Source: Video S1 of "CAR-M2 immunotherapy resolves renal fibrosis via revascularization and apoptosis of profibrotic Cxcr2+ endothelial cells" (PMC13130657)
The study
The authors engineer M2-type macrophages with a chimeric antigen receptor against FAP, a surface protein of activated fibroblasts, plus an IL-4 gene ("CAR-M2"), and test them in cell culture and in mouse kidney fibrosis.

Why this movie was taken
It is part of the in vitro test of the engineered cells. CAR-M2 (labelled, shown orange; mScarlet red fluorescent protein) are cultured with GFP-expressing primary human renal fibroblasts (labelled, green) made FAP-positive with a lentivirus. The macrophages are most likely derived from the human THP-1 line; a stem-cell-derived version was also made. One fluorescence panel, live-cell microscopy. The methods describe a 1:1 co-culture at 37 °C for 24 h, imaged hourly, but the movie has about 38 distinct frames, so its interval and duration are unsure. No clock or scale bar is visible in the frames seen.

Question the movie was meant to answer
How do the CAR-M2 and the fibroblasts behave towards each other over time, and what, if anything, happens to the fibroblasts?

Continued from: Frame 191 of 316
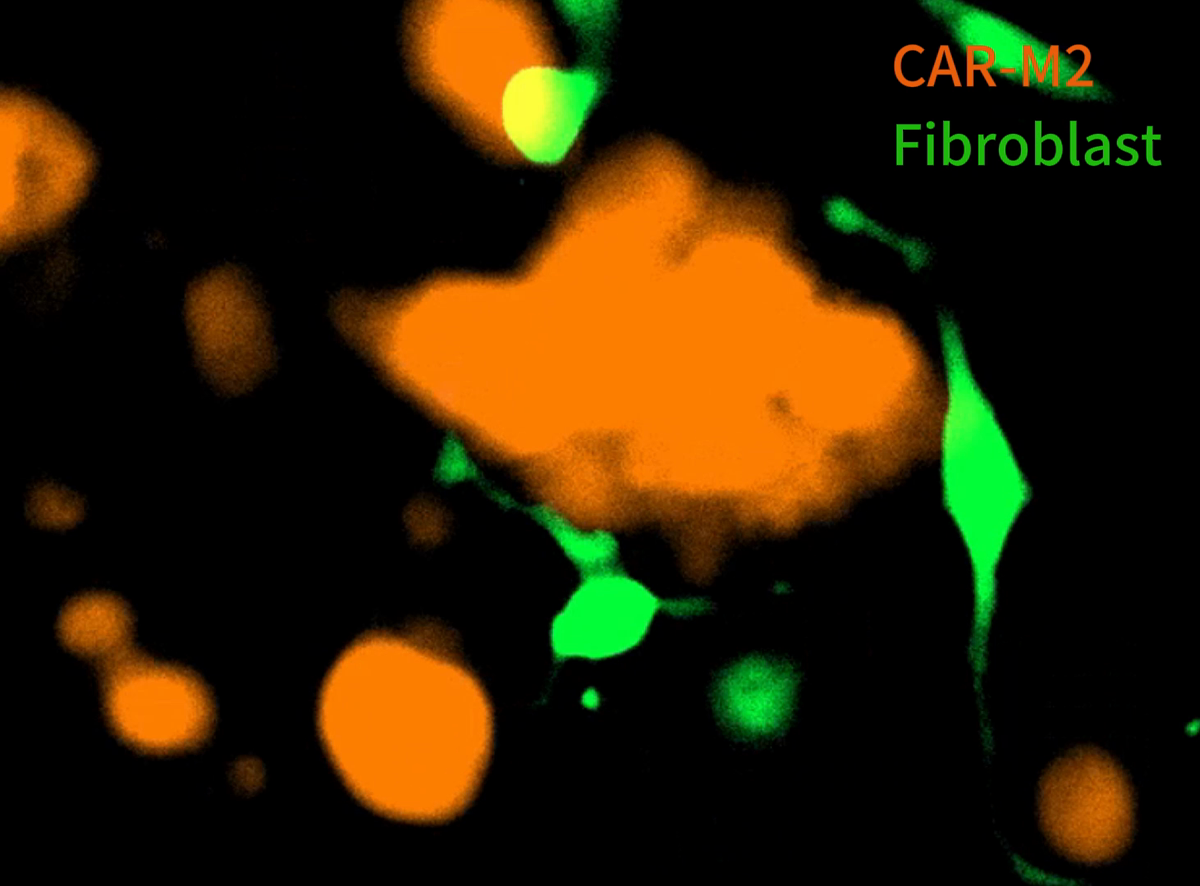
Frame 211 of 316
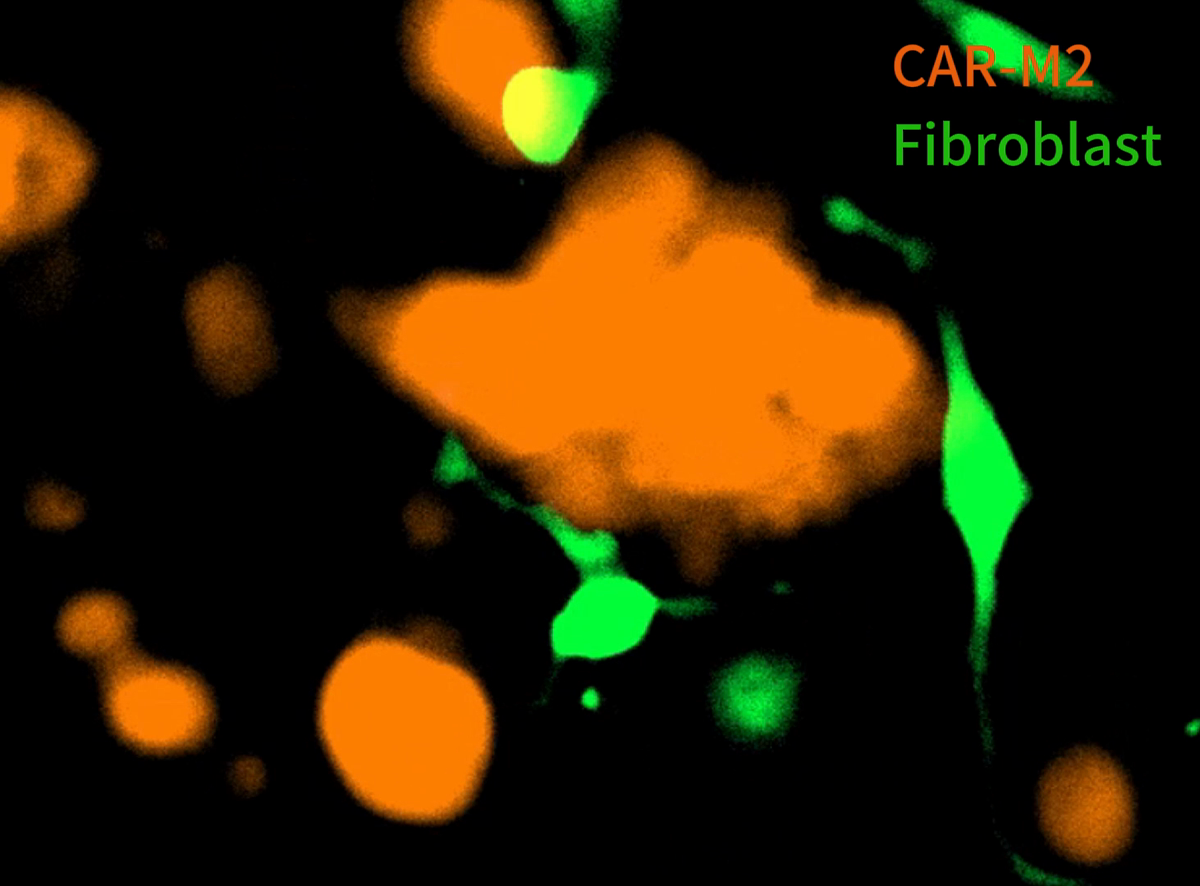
Neither the macrophages nor the fibroblasts visibly changed: the overlapping pair, the contracted compact fibroblast with its beaded processes and the cluster's flank against the long fibroblast all match down to the grain of their dim edges, so one recorded image is again being held. The stillness does not show that the overlap is stable or that fibroblast retraction has paused.

The signs of damage therefore still rest on a single time point. Fibroblasts can round up and retract reversibly, and the long cell's upper process may still be joined to its body by a strand too thin or out of focus to detect. Real engulfment by the upper macrophage should next draw the remaining GFP inside its outline and then dim it as lysosomes acidify and digest it, whereas a fibroblast merely lying over or under it could separate intact.

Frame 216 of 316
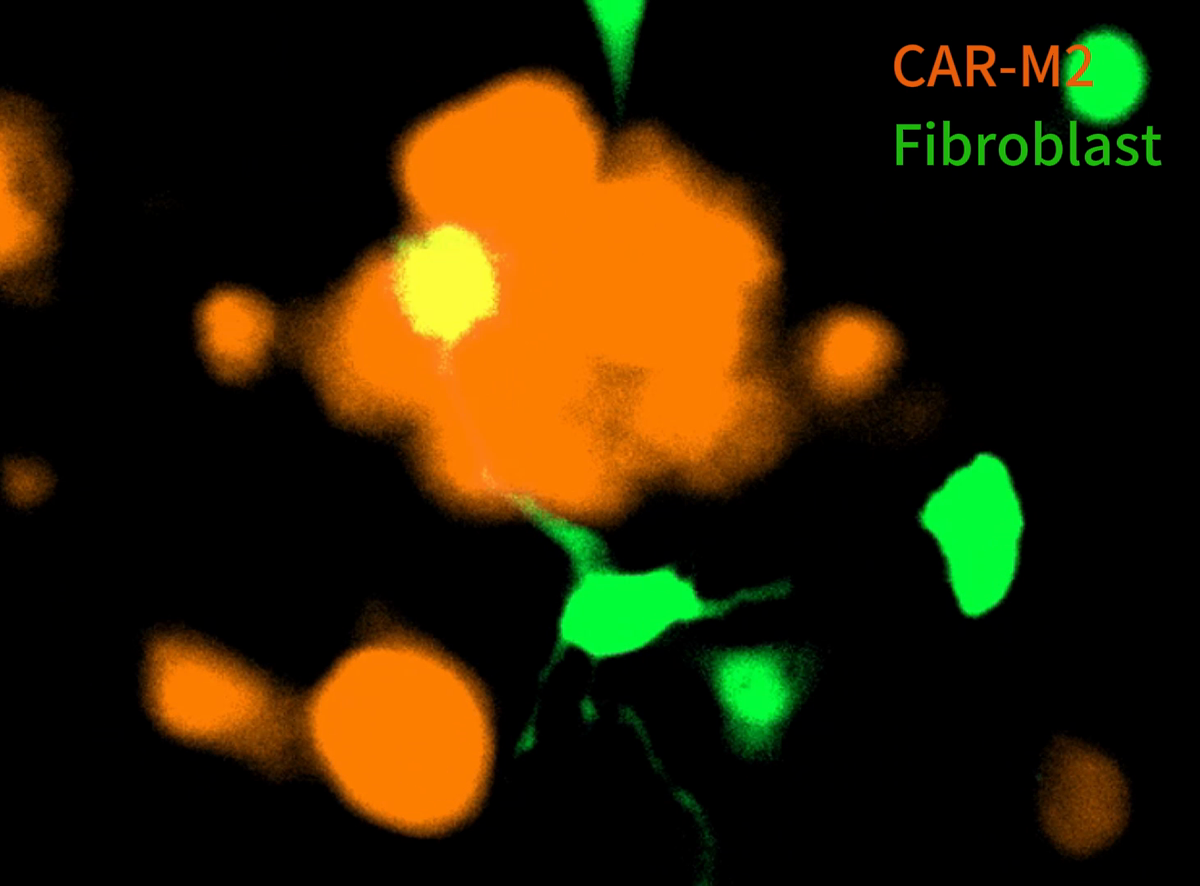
A rounded GFP body now lies almost wholly within the macrophage cluster's outline, the closest approach to engulfment so far, yet it is still tied to a fibroblast outside. A continuous GFP strand runs from it across the cluster into the upper process of the compact fibroblast, along the line where that process already dipped inside the macrophage edge. Material sealed in a phagosome should have no such link, so the body may lie above or below the macrophages, or be only partly taken up. It is about the size of a whole rounded fibroblast, too large for an ordinary process tip. It could therefore be the upper fibroblast, brought in as its macrophage joined the cluster and touching or crossing the compact cell's process. FAP binding could drive this, but the GFP is bright and digestion is not evident. The tapered fibroblast above might instead be the earlier upper cell, pulled free.

The compact fibroblast has broadened again and carries several fine processes, so its retraction was at least partly reversible. The longest strand below it has no visible link to its body and lies where a faint one ran before, so it probably belongs to a fibroblast beyond the field. The long fibroblast has lost its processes and contracted away from the cluster, and a spindle-shaped fibroblast at the upper edge appears to have rounded up. Neither is enclosed, so adhesion loss can occur without uptake, from prior contact, secreted factors or culture stress.

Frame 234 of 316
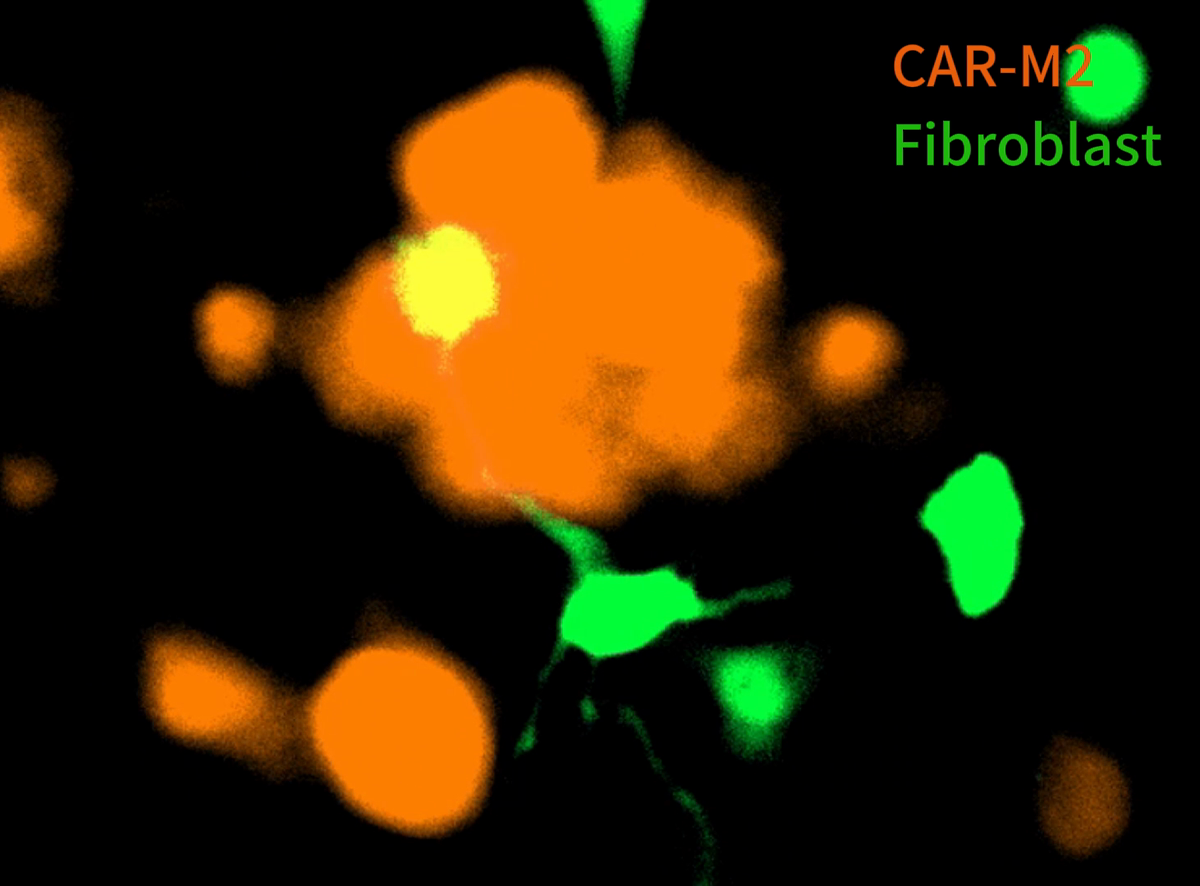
Neither the macrophages nor the fibroblasts visibly changed: the GFP body within the cluster, the strand leading from it and the fibroblasts' fine processes all match down to the grain of their dim edges, so one recorded image is again being held. The unchanged GFP therefore does not show that the body is resisting digestion, and the engulfment reading still rests on a single time point.

The compact fibroblast's state also remains open. Its fine processes could be living extensions, but the small GFP pieces below it could equally be retraction fibres or fragments left by a shrinking cell. If the body in the cluster has been taken up, its strand should later break and its GFP fade; if it is still part of the compact fibroblast, the two should stay joined. A broken strand alone would not decide it, because a dying fibroblast also breaks up.

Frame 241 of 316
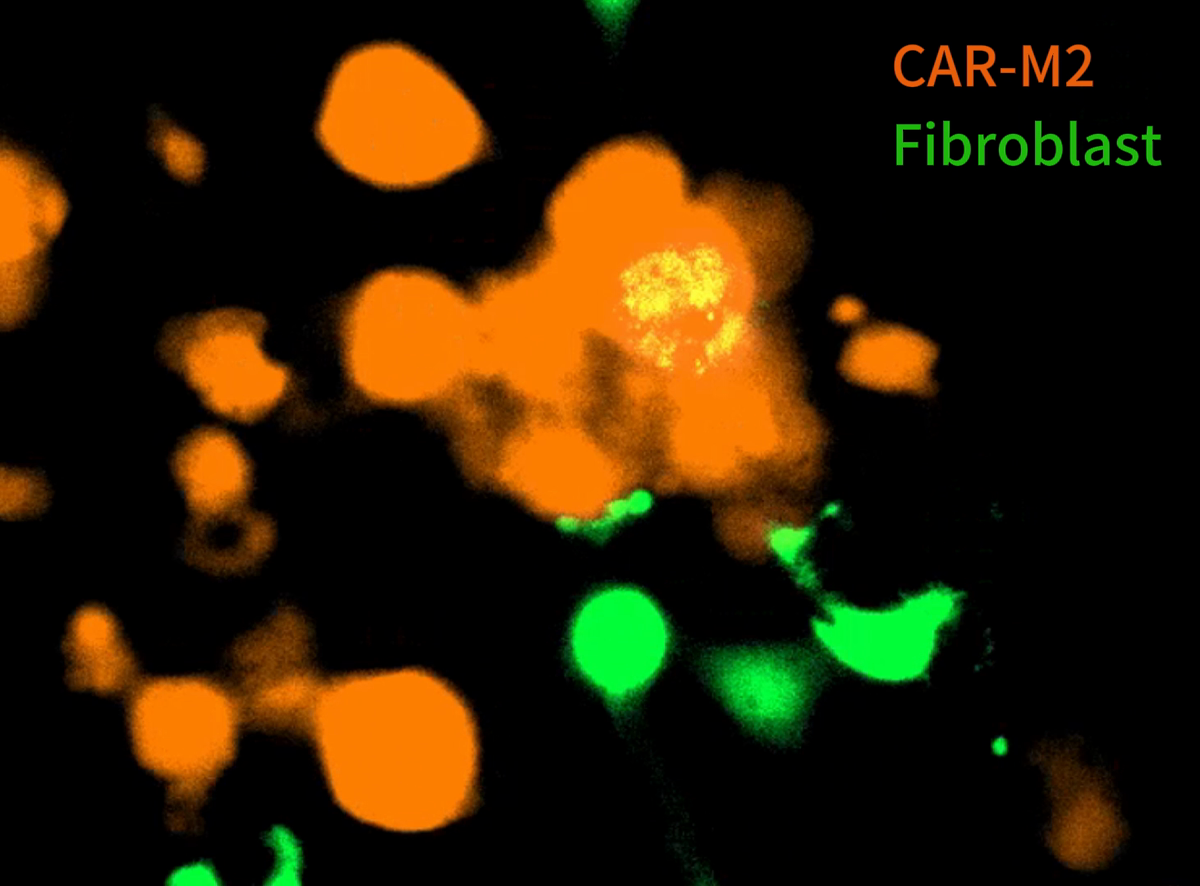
Fibroblast material overlapping a macrophage has broken into granules, which fits either engulfed cargo or a fibroblast fragmenting against the cluster. GFP inside the outline has changed from one smooth, bright body to a mottled mass of granules on a fainter background. The mass still keeps a single round outline, roughly one cell across, and its total displayed GFP is only about a tenth below that of the earlier body, so large-scale acid quenching is not evident. One large phagosome, several small ones, or an apoptotic fibroblast above or below the macrophage would all look much like this. The mass lies on the opposite side of the cluster from the earlier body, so it may be that body carried along or a second fibroblast, such as the rounded one from the upper edge, now missing.

The strand is gone, and the compact fibroblast has become a smooth sphere with a faint tail, leaving beaded GFP pieces at the cluster's edge. Its adhesions have probably failed, which supports damage over healthy process extension. The fibroblast on the other side is now crescent-shaped, with debris nearby and a ragged process reaching a dim macrophage. The cluster has also loosened, with rounded macrophages around it.

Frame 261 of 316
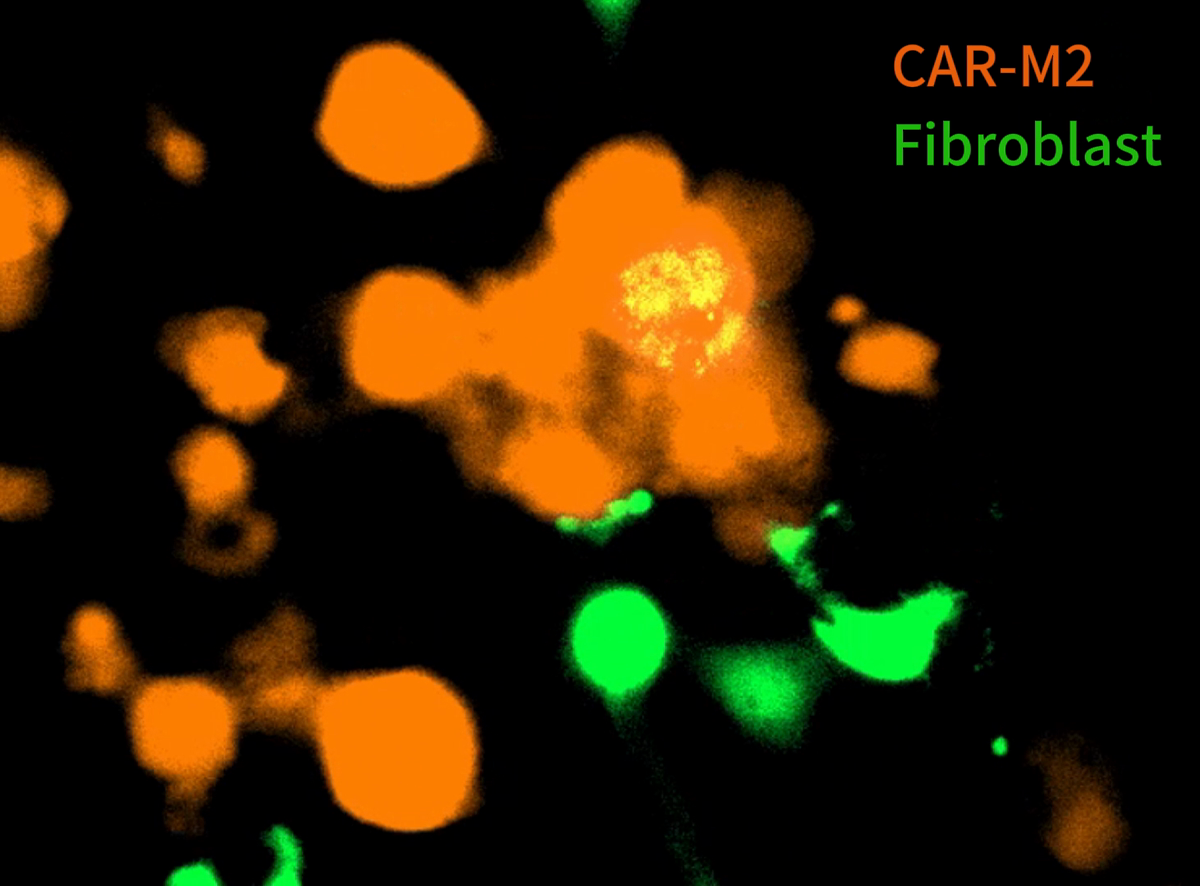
Neither the macrophages nor the fibroblasts visibly changed: the granular GFP inside the cluster's outline, the spherical fibroblast with its faint tail and the beaded pieces at the cluster's edge all match down to the grain of their dim borders, so one recorded image is again being held. The stillness therefore does not show that digestion has stalled, or that the rounded fibroblast has stopped deteriorating.

The granules' arrangement, a large patch with smaller grains curving around a GFP-poor area, would suit cargo in phagosomes packed around the macrophage's nucleus or a vacuole, though that is a guess; it would also suit a fibroblast that broke up around its own nucleus. Granules that travel with the macrophage and fade would support internal digestion; granules left behind would favour debris lying above or below it.

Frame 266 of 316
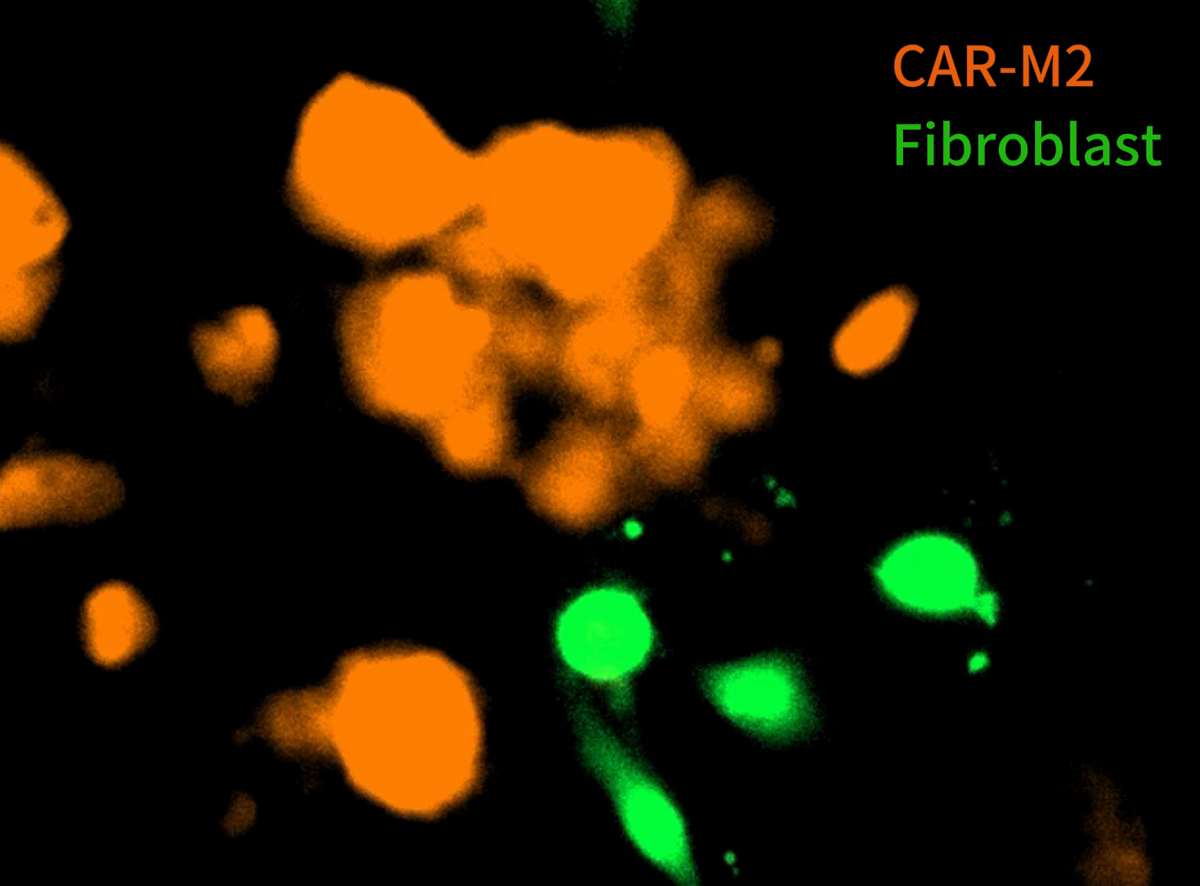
The granular GFP has gone from the cluster, as it would if phagosomes acidified and degraded it, but also if the fragments drifted off or left focus. GFP is quenched in acidic lysosomes (PMC11864615), so it could fade before the protein is fully digested. The cluster has partly withdrawn from where the granules lay, and none remain there. That argues against debris fixed to the dish, yet most of the beaded material outside the macrophages vanished in the same step, so disappearance alone does not prove digestion. The loss falls between two recorded images, with no intermediate fading, while a large macrophage joined the cluster's upper side and gaps opened below. Bright GFP would show through mScarlet, because the labels add, so masking is not the explanation; only GFP below the display cut-off could persist unseen.

Outside the cluster, the crescent-shaped fibroblast has retracted into an oval body, leaving small GFP pieces. The spherical fibroblast persists unengulfed; a faint patch of mScarlet overlaps its centre and lower edge, perhaps a macrophage fragment or thin protrusion. A spindle-shaped fibroblast now lies along its faint tail, so that tail may have been this arriving cell's process, and some fibroblasts still appear able to spread and crawl.

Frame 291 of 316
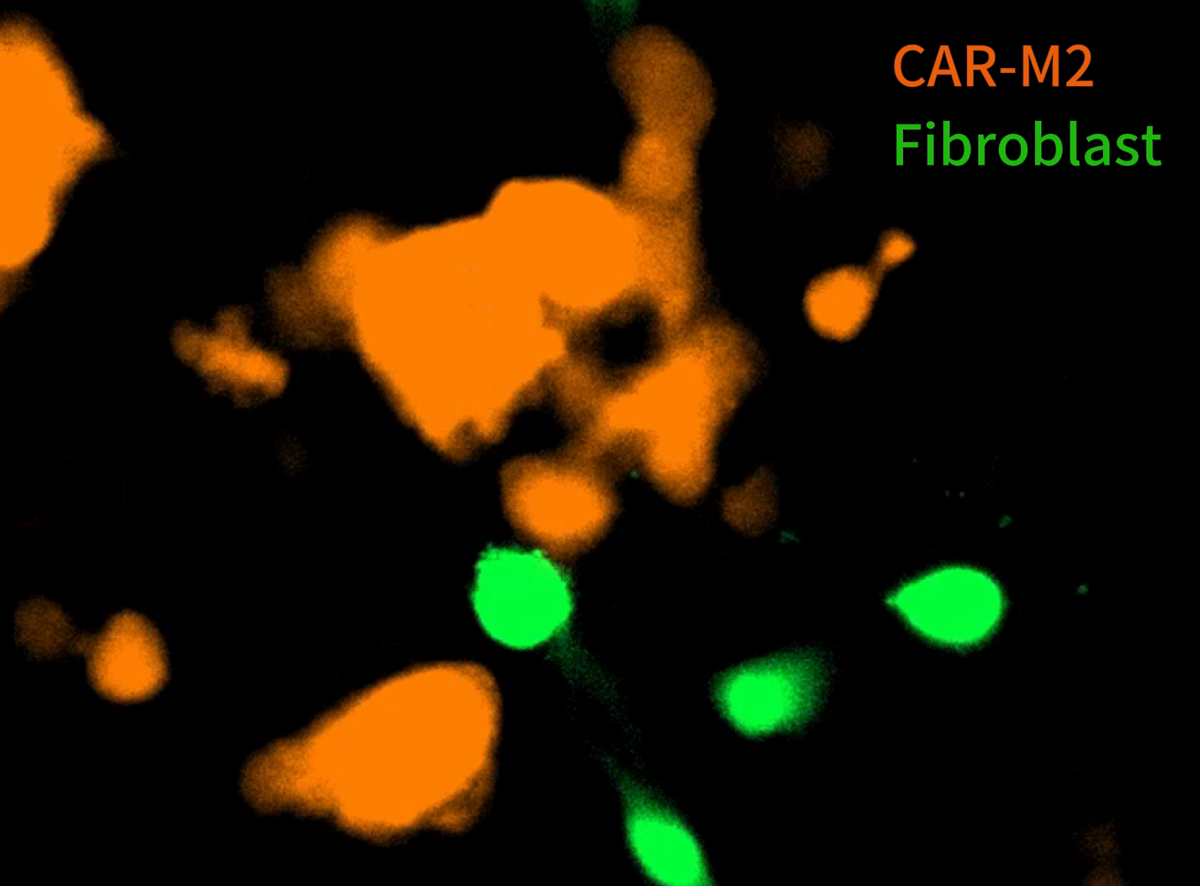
The spherical fibroblast now meets a rounded macrophage at the cluster's lower edge, giving the receptor a new chance to bind FAP. The fibroblast has moved nearly one cell diameter, farther than its neighbours, so this is not just a field shift; a poorly anchored cell could have been pulled by a macrophage or simply drifted. Its once-smooth surface is roughened with small GFP grains mainly on the side facing the macrophage, which could be blebbing, nibbling or stuck debris. It remains bright and no cup surrounds it, and the faint mScarlet patch over it is gone. The faint strand toward the spindle-shaped fibroblast has thinned as the two separated, so it could belong to either cell.

No granular GFP has reappeared in the rearranged cluster, and bright GFP would be visible through mScarlet. This fits quenching or digestion, but also loss of the fragments, since most GFP pieces outside the macrophages are gone as well. The retracted fibroblast has become a smooth teardrop without macrophage contact. Above, dim macrophages lie in a chain near the faint GFP at the field's edge, while the larger macrophages mass together around newly opened gaps.

